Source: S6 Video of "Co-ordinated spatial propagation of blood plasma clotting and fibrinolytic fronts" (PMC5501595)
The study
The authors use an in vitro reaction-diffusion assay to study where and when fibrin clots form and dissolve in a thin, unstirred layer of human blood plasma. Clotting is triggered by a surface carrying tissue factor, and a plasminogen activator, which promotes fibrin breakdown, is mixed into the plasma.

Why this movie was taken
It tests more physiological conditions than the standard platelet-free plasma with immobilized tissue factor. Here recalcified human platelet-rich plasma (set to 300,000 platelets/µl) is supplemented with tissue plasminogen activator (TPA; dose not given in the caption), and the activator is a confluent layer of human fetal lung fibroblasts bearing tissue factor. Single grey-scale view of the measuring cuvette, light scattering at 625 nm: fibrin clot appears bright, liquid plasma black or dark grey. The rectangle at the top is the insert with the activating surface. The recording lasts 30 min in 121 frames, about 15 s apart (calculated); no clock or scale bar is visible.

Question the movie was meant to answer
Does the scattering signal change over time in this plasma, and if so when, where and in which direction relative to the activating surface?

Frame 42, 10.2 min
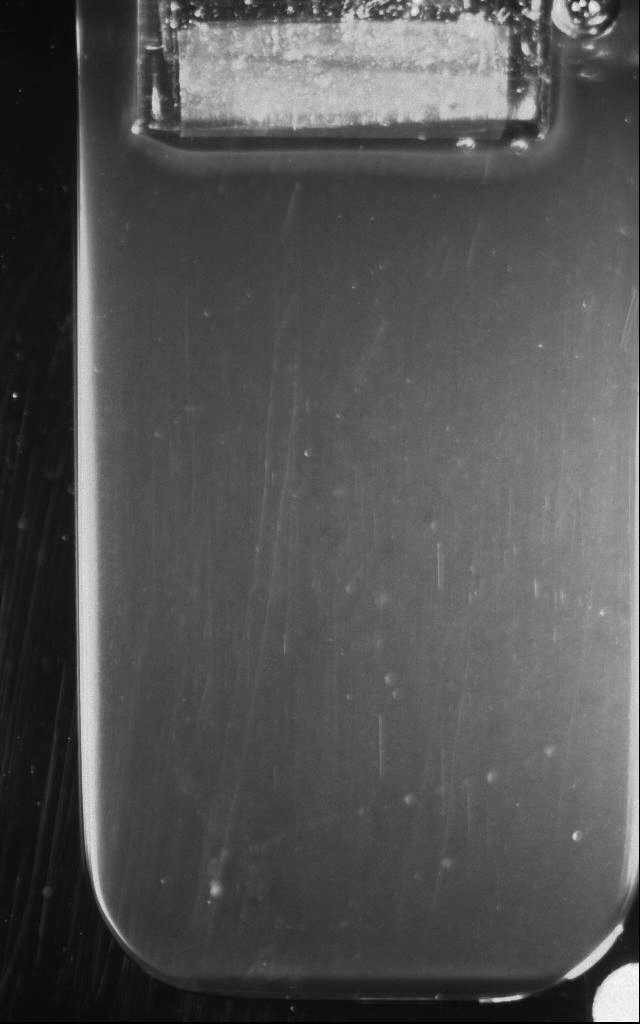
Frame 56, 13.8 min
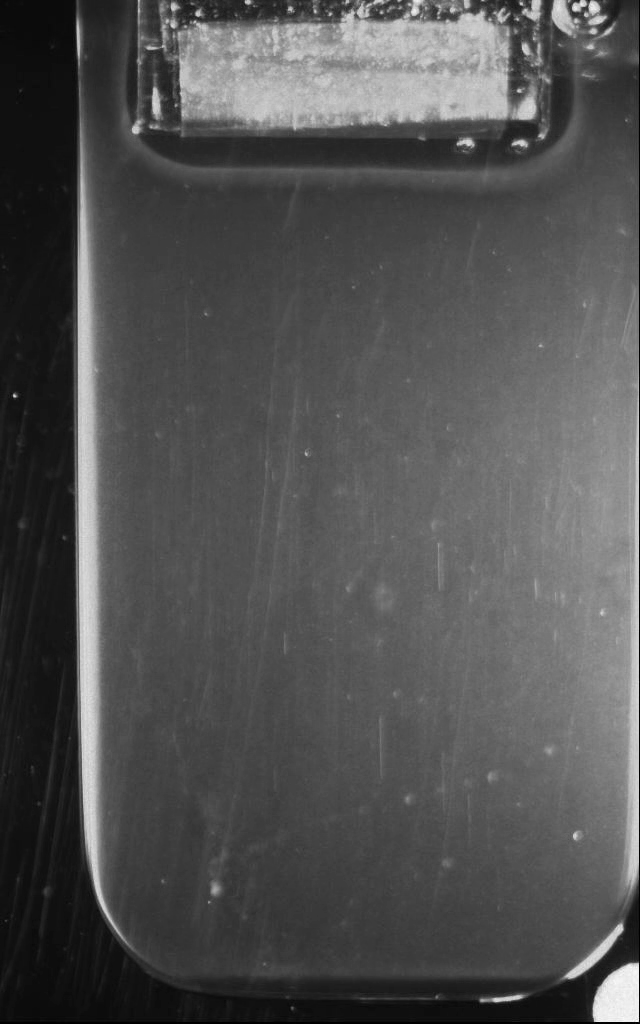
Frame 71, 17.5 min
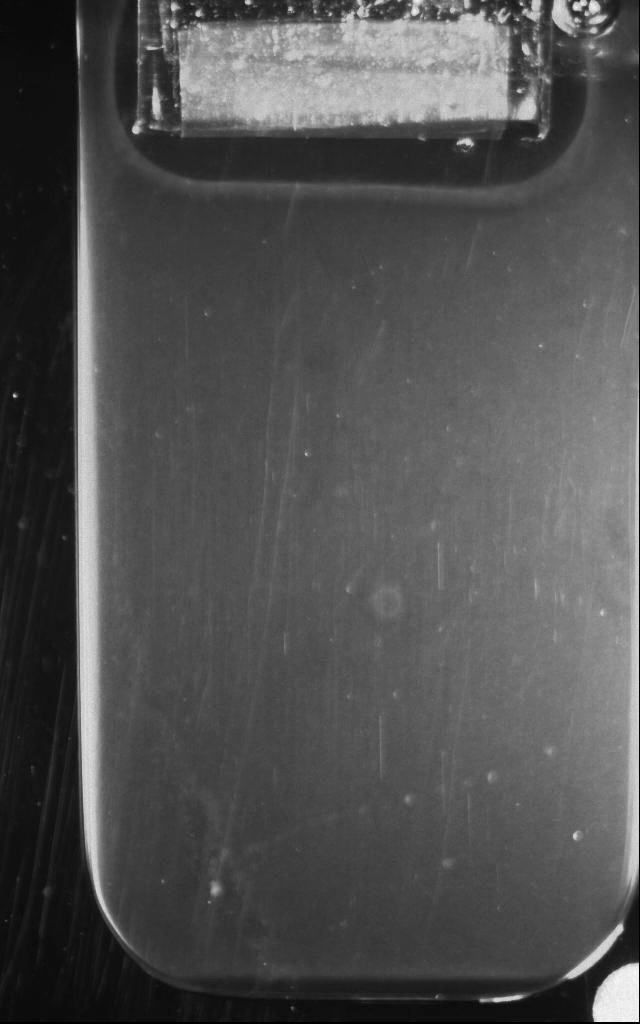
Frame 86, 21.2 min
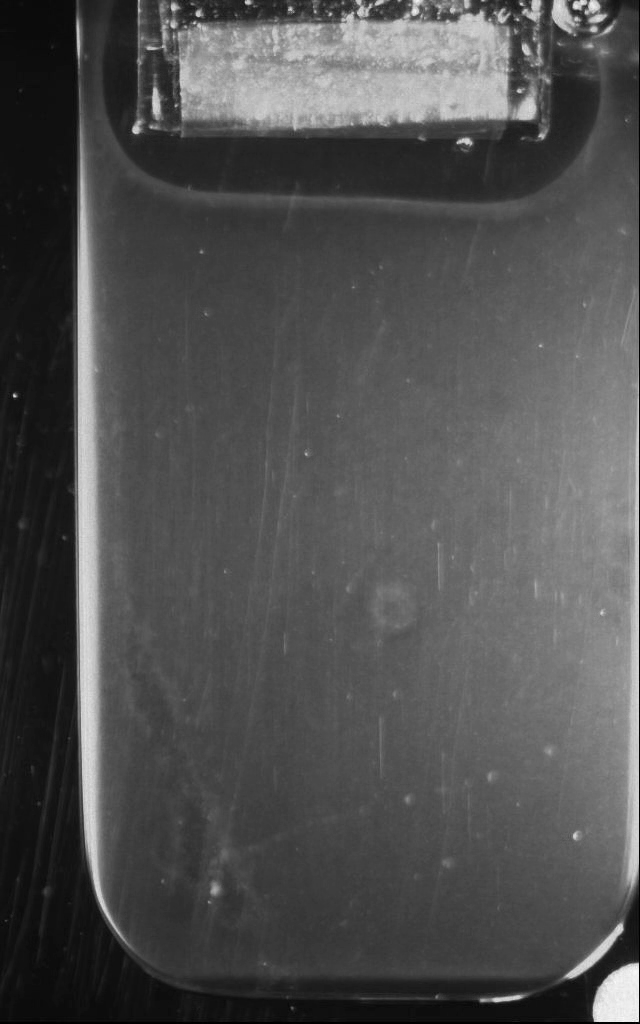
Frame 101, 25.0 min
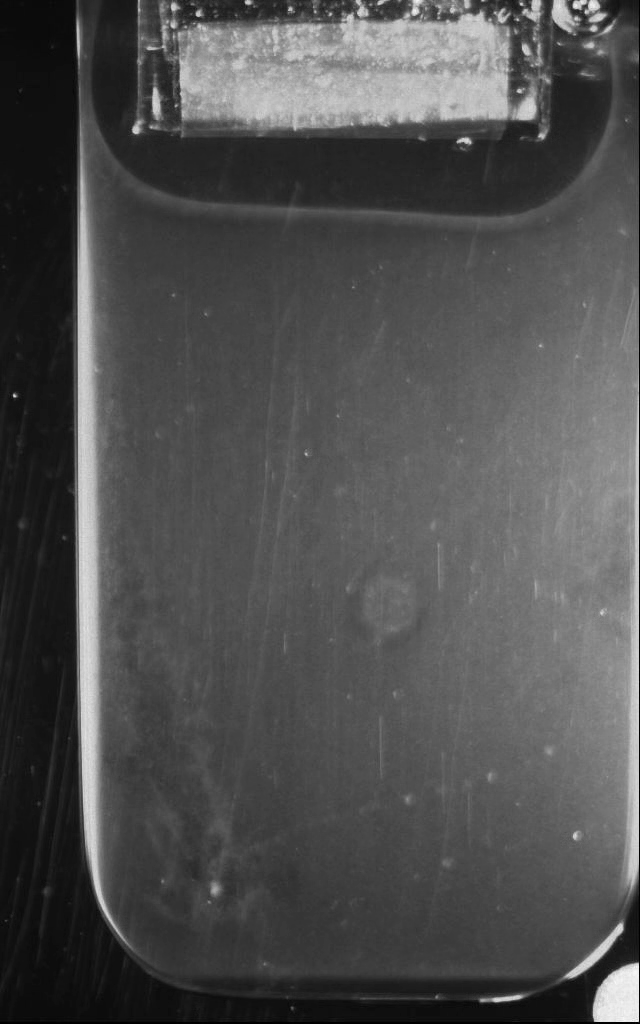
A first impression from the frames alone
Scattering lost from the cleared zone does not reappear in the band. Seen: the cleared zone is uniformly darker than the starting liquid plasma and keeps widening, yet the band becomes narrower and fainter and few bright clumps remain behind it. If platelets were simply swept outward and kept their scattering, the band should gain signal as the zone grows. Inference: platelets may instead have lost scattering in place through activation, been packed into aggregates that scatter less per platelet, or left the imaged layer. Sweeping alone, favoured as one option in the notes, is weakened by this rough mass balance.

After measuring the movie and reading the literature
Platelet plasma ends darker after its clot dissolves
In two of two movies of plasma containing platelets, the region where a clot formed and dissolved scatters clearly less light than before, and the missing signal does not appear in the moving clot band; why the signal is lost was not tested.

The cause was not tested: no platelet is resolved or labelled, and the deciding controls (labelled platelets, a blocker, agonist without fibrin, PRP without tPA) are not in these files. Each condition is one movie.

What is seen. In S6 the zone left by the dissolved clot falls to 36-38 grey levels at rows that began at 60-62, with background steady at 23; about 60% of the starting signal above background is gone. The other platelet-rich movie, S4, started by immobilized tissue factor, falls from about 74 to 48. So 2 of 2 platelet-rich movies show it, against 0 of 3 platelet-free movies with lysis at comparable size. Those three are not perfectly flat: a few levels are lost, depending on which early frames are the baseline.

The missing signal is not in the band. From frame 71 to 121 band change per unit deficit was -0.06 in S6 and -0.16 in S4, where full transfer would give +1. The reader's balance holds, except that late in S6 the band is steady rather than fading.

A feature outside the finding helps. Both platelet-rich movies have a dark rim just ahead of visible fibrin, at all ten frames sampled: 3.4-6.8 levels below far field in S6, 2.5-5.8 in S4. The other four movies have none. It is present at frames 15-30, before any cleared zone, so it is not glare from that zone. Outward sweeping would brighten this plasma. Against a general rule, only 1 of 3 spontaneous islands has a clear rim, and the rim is much smaller than the final loss, most of which happens where fibrin hides it.

Inference: platelets lose scattering near where they are, by clumping or shape change, and lysis uncovers it. Clumping is known to lower turbidity (PMC6470167), but few clumps are visible. Dense packing into the band and settling after lysis remain possible. Shading is directly excluded in S4; the same scratch test failed in S6. Intensity cannot count platelets, so what is rejected is only sweeping that conserves scattering. Plasma preparation may also differ between groups.

The source says PRP shows the very same pattern and reads scattering as fibrin. Fig 3C shows the dark zone uncommented. Appendix Fig B shows this experiment; I read its caption but its picture could not be opened. Searches found no report of the deficit or rim. It is a new setting for a known optical effect.

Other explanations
(1) Swept outward with scattering conserved: predicts slope +1; seen -0.06 and -0.16 in 2 of 2. Would need band fibrin to shrink by just the same amount; S5 band is level late, 460 to 446. About 5%. 
(2) Swept or retracted into the band and packed so scattering per platelet is lost: NOT excluded; the rim could be pull from ahead. About 15%. 
(3) Clumps settling or sticking to the faces after lysis: not excluded; direction of gravity unknown; cannot by itself give a rim ahead of fibrin. About 10%. 
(4) Shading or illumination loss: background constant; S4 scratches keep contrast in the zone (slope 0.98; far 0.86). The same test FAILED in S6 (0.16; far 0.50), where early frames carry debris and compression smoothing; a second version with late-defined features shows no contrast loss but is biased by choosing late features. So directly excluded in S4 only. About 3%. 
(5) Plasma differences or fibrinogen consumption: platelet-free loss is small. Under 3%. 
(6) Sharpening halo round a bright band: 0 of 4 other movies, with brighter bands, have one. Under 2%.

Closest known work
Nearest opened: PMC6470167: aggregation makes a platelet suspension less turbid because scattering particles become fewer. Same principle; differs in being stirred, ADP-driven, in transmitted light, without fibrin or space. PMC5638243 (opened): absorbance falls on aggregation, scaled from PRP to PPP; shaken wells. PMC11427729 (opened): in thrombin-clotted PRP, turbidity tended to fall after its maximum with retraction, and platelets formed micro- then macro-aggregates; baseline subtracted, no post-lysis deficit in the passages read. PMC12283144 (opened): confocal clotting and lysis from activated platelets; no scattering balance found. PMC13418586 (not opened, abstract): darkfield platelet aggregation in flow. PMC5501595 (source): shows, does not describe. Left as new: the deficit after lysis, its absence from the band, and the dark rim ahead of fibrin, in 2 movies. Nine searches found no report of these; that covers titles and abstracts of open papers only.

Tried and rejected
Bulk drift as the cause: beside the measured window S6 falls about 2-3 levels and S4 3-4; lower down S6 falls up to 10; the zone falls 22-27; S5 and S3 bulk is nearly flat. Rim against far field gave -2.3 +/- 1.0 in S4 with a mean-window measure and -2.5 to -5.8 with the rim minimum; a minimum is biased low, but gives -0.4 to +0.9 in the other four movies. Islands: S6 island -12.7 at 40-48 px against -2.6 far; upper S4 island no clear rim and close to the band; lower S4 island -3.3 against about -2.5, too weak to count. Scratch control clean in S4, not in S6. Frame-to-frame fluctuation as a clump detector: falls in the zone (1.48 to 0.84) but also in the far field (2.14 to 1.37) and with brightness, so it decides nothing. No real lengths assigned: no scale bar.

